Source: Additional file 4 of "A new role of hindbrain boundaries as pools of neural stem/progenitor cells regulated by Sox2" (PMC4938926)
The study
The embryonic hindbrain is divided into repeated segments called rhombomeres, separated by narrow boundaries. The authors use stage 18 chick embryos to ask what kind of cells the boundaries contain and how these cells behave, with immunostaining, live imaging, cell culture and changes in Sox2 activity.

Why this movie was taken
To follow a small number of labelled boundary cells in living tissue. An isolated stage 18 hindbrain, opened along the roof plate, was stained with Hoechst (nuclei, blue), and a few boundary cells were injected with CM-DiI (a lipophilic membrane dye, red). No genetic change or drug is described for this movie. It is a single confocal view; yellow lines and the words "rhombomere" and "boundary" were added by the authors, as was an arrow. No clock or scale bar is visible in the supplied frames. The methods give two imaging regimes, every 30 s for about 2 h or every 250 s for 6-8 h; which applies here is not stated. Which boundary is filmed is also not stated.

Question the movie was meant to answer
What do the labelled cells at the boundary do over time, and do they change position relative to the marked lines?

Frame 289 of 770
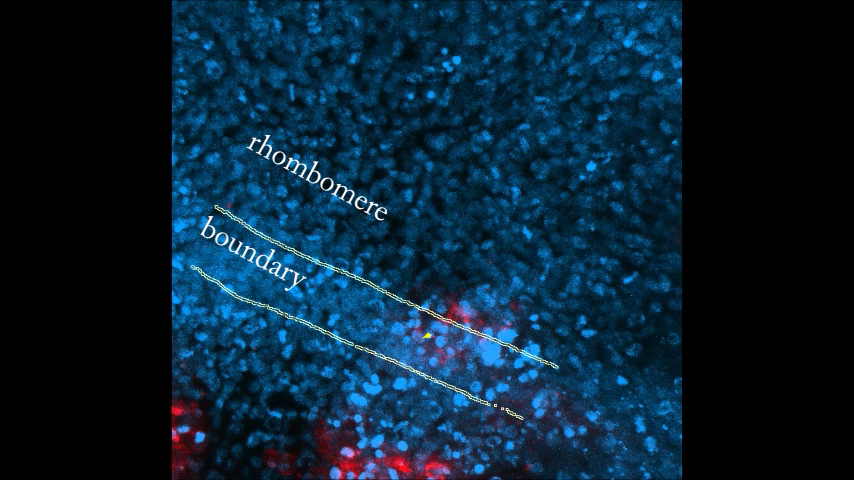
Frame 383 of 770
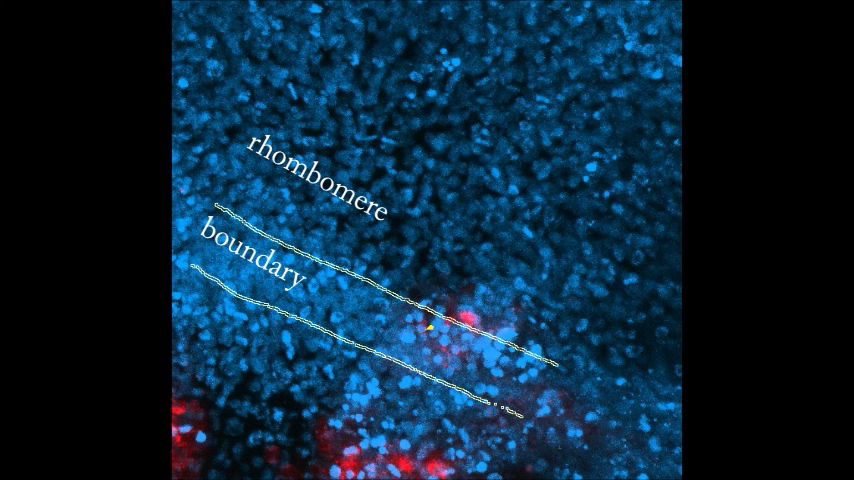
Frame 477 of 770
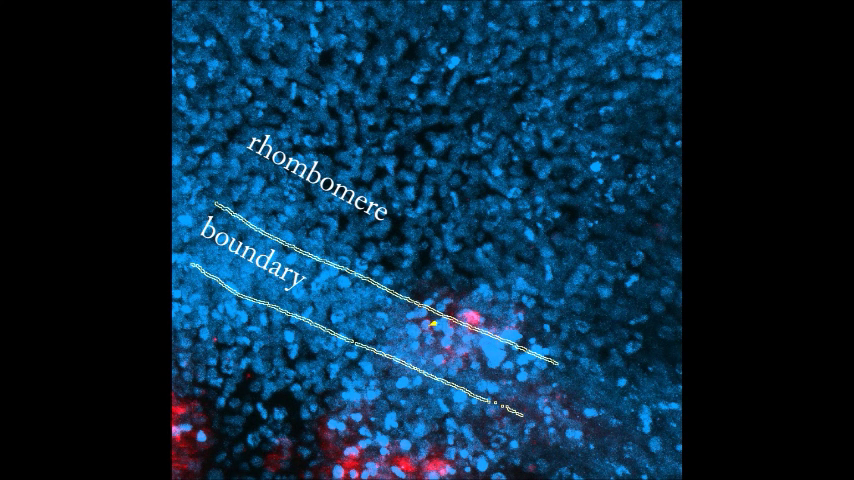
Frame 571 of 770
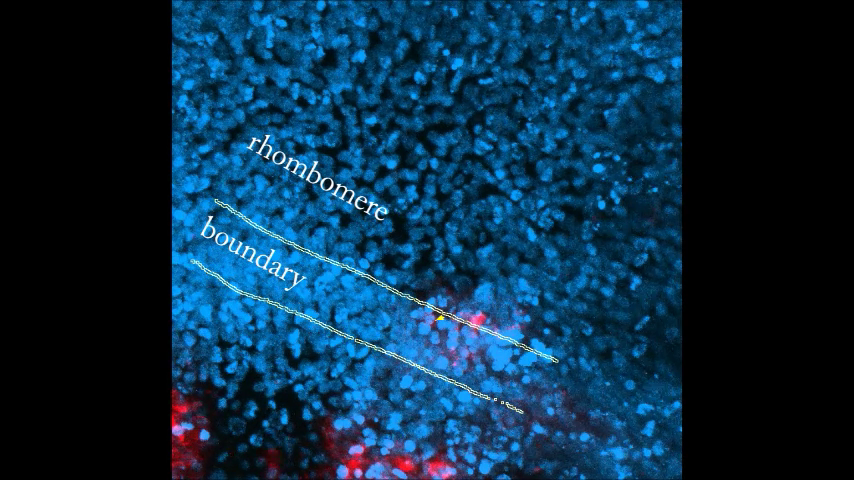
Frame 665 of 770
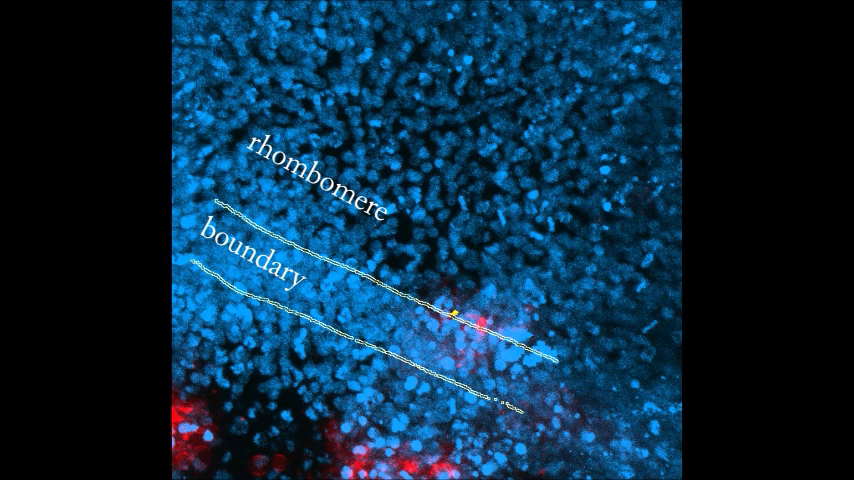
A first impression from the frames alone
One boundary cell approaches the rhombomere-side edge in reversible steps, then stalls there and slides along it. Frames: the marked cell starts about two nuclear diameters inside the line, swings back and forth, approaches mainly between 477 and 645, then from about 645 to 753 stays within half a nuclear diameter of the line while moving along the boundary. The strongly labelled neighbour drifts the same way late, so part of the slide is shared tissue movement. Established: Eph/ephrin repulsion and actomyosin tension can restrict crossing at rhombomere borders. Inference: the stall may be a cell meeting a mechanical or repulsive edge before leaving, or nuclear movement inside a stationary cell. The step past the line rests on the authors' arrow, because the nucleus cannot be followed after about 650.

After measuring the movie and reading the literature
Boundary cell's approach is real; stall is unproven
One labelled cell in the embryonic chick hindbrain moves toward the edge of its boundary zone farther than any neighbouring nucleus that could be compared, but whether it then halts there cannot be told, because a drawn line hides about half to three quarters of it and most of its later slide is shared by the tissue.

In the opened stage 18 chick hindbrain, one cell rimmed with red dye begins inside the strip the authors call the boundary and ends near its upper edge. The first reader saw a stepwise approach, a stall at the edge and a slide along it. These parts fare differently.

The weakest part first. Whether the cell stalls cannot be told. From frame 659 the drawn line and arrow hide mostly 50-75% of the nucleus, in a crowd of others. I sent artificial nuclei under the line: the tracker followed 4 of 16 moving steadily and 1 of 16 made to stop. A slowing is fitted from frame 643, when only about a tenth of the nucleus is hidden, and the authors' arrow slows relative to the tissue; these favour a real slowing. Yet relative to the line the arrow keeps three quarters of its earlier speed, and only 8 of 44 neighbours moved outward as far as the tracked spot in the supposed stall.

The approach of this one cell is sound. Between frames 479 and 643 it came 11 px (about one nuclear diameter) closer to the line; none of 33 neighbours came as far. Before the line touches the nucleus, at 493-613, it moved 7.5 px and none of 41 neighbours matched it. Two of 67 tracks, many shorter, were steeper by slope, so it is an extreme among a few outward movers. A total of two diameters needs a join across a 6.6 px gap, which its red rim supports. The early backward swing lies within the range of its neighbours.

The slide is mostly shared: neighbours moved 8.2 px along the line, the cell 13.6 px. The line was placed by hand and did not follow the rightward drift. One bright labelled patch meanwhile shifted from the rhombomere side into the strip.

In the two companion movies marked cells leave the boundary. One lingers near its line first, with uncertain identity; the other shows no visible stop. Neither establishes a barrier.

Barriers at rhombomere borders are documented, and mouse clones seldom cross them. Here there is no border marker, no depth and no cell outline, so cause is untested and nuclear movement inside a fixed cell remains open. What stands is the authors' own point, that a boundary cell moves outward, now measured against its neighbours for one cell.

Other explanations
(a) Real slowing of the cell at a mechanical or repulsive edge (Eph/ephrin, actomyosin): about 0.12. For: the tissue-corrected slowing begins before heavy covering; one nucleus lingers near its line in Additional file 3; such barriers are documented at zebrafish segment borders (PMC8633894). Against: the edge is hand drawn, with no marker; the flank of the boundary strip need not be the Eph/ephrin interface (inference); outward motion relative to the line continues. Mechanism untested.
(b) Nuclear movement, or loss into depth, within a stationary cell: about 0.2 for the slowing, and possibly part of the approach. For: only a nucleus and faint rim are seen; rim red drops after 659 (itself affected by the overlay); steps are uneven. Against: the red rim stays with the nucleus across 457-493 and by eye through the approach. Cannot be run without z.
(c) Tissue drift alone for the whole path: about 0.02; excluded for the approach by 0 of 33 neighbours, but accounts for most of the slide.
(d) Slowing with another ordinary cause, such as crowding or random pausing (it also slowed at 560-600): about 0.06.

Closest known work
Nearest: PMC4938926 (source, opened). Same: boundary cells move into the rhombomere, shown by this very movie. Left as new: only a drift-corrected measure of one cell, which adds no new biology; the stall is not in it and is not shown here either.
PMC10911165 (opened, passages): same group; boundary Sox2+ cells supply rhombomeres horizontally via cell division; no edge-stall track in passages read.
PMC2853563 (opened, passages): mouse clones, 34 of 116 abut and respect boundaries, 12 of 116 cross, boundary-respecting clones are longer mediolaterally; same theme of restriction and spread along the border, but fixed clones between rhombomeres, not a live boundary cell.
PMC8633894 (opened, passages): review of Eph/ephrin tension and actomyosin cable at zebrafish segment borders; gives a possible mechanism, not this behaviour.
PMC13073651 (opened, passages): review of the same mechanism.
PMC2791877 (search listing only, not opened): retinal nuclear migration is largely stochastic; a lead for uneven steps.

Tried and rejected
First drift script failed, replaced by windowed cross-correlation. Fixed-column reading of the line failed from text contamination. First Additional file 5 analysis ran out of memory, redone. My colour-based covering measure (80-100%) was rejected: it also reads 38-65% away from the line; the geometric measure gives mostly 50-75% from frame 659. The idea that covering alone creates the stall was rejected: spike-ins that were followed keep moving, and the fitted slowing begins before heavy covering. The five-position spike-in was too few and was extended to 16 positions with an added artificial stall, which showed that the tracker is unreliable at this place. Literature searches on live imaging at rhombomere borders found no matching track.

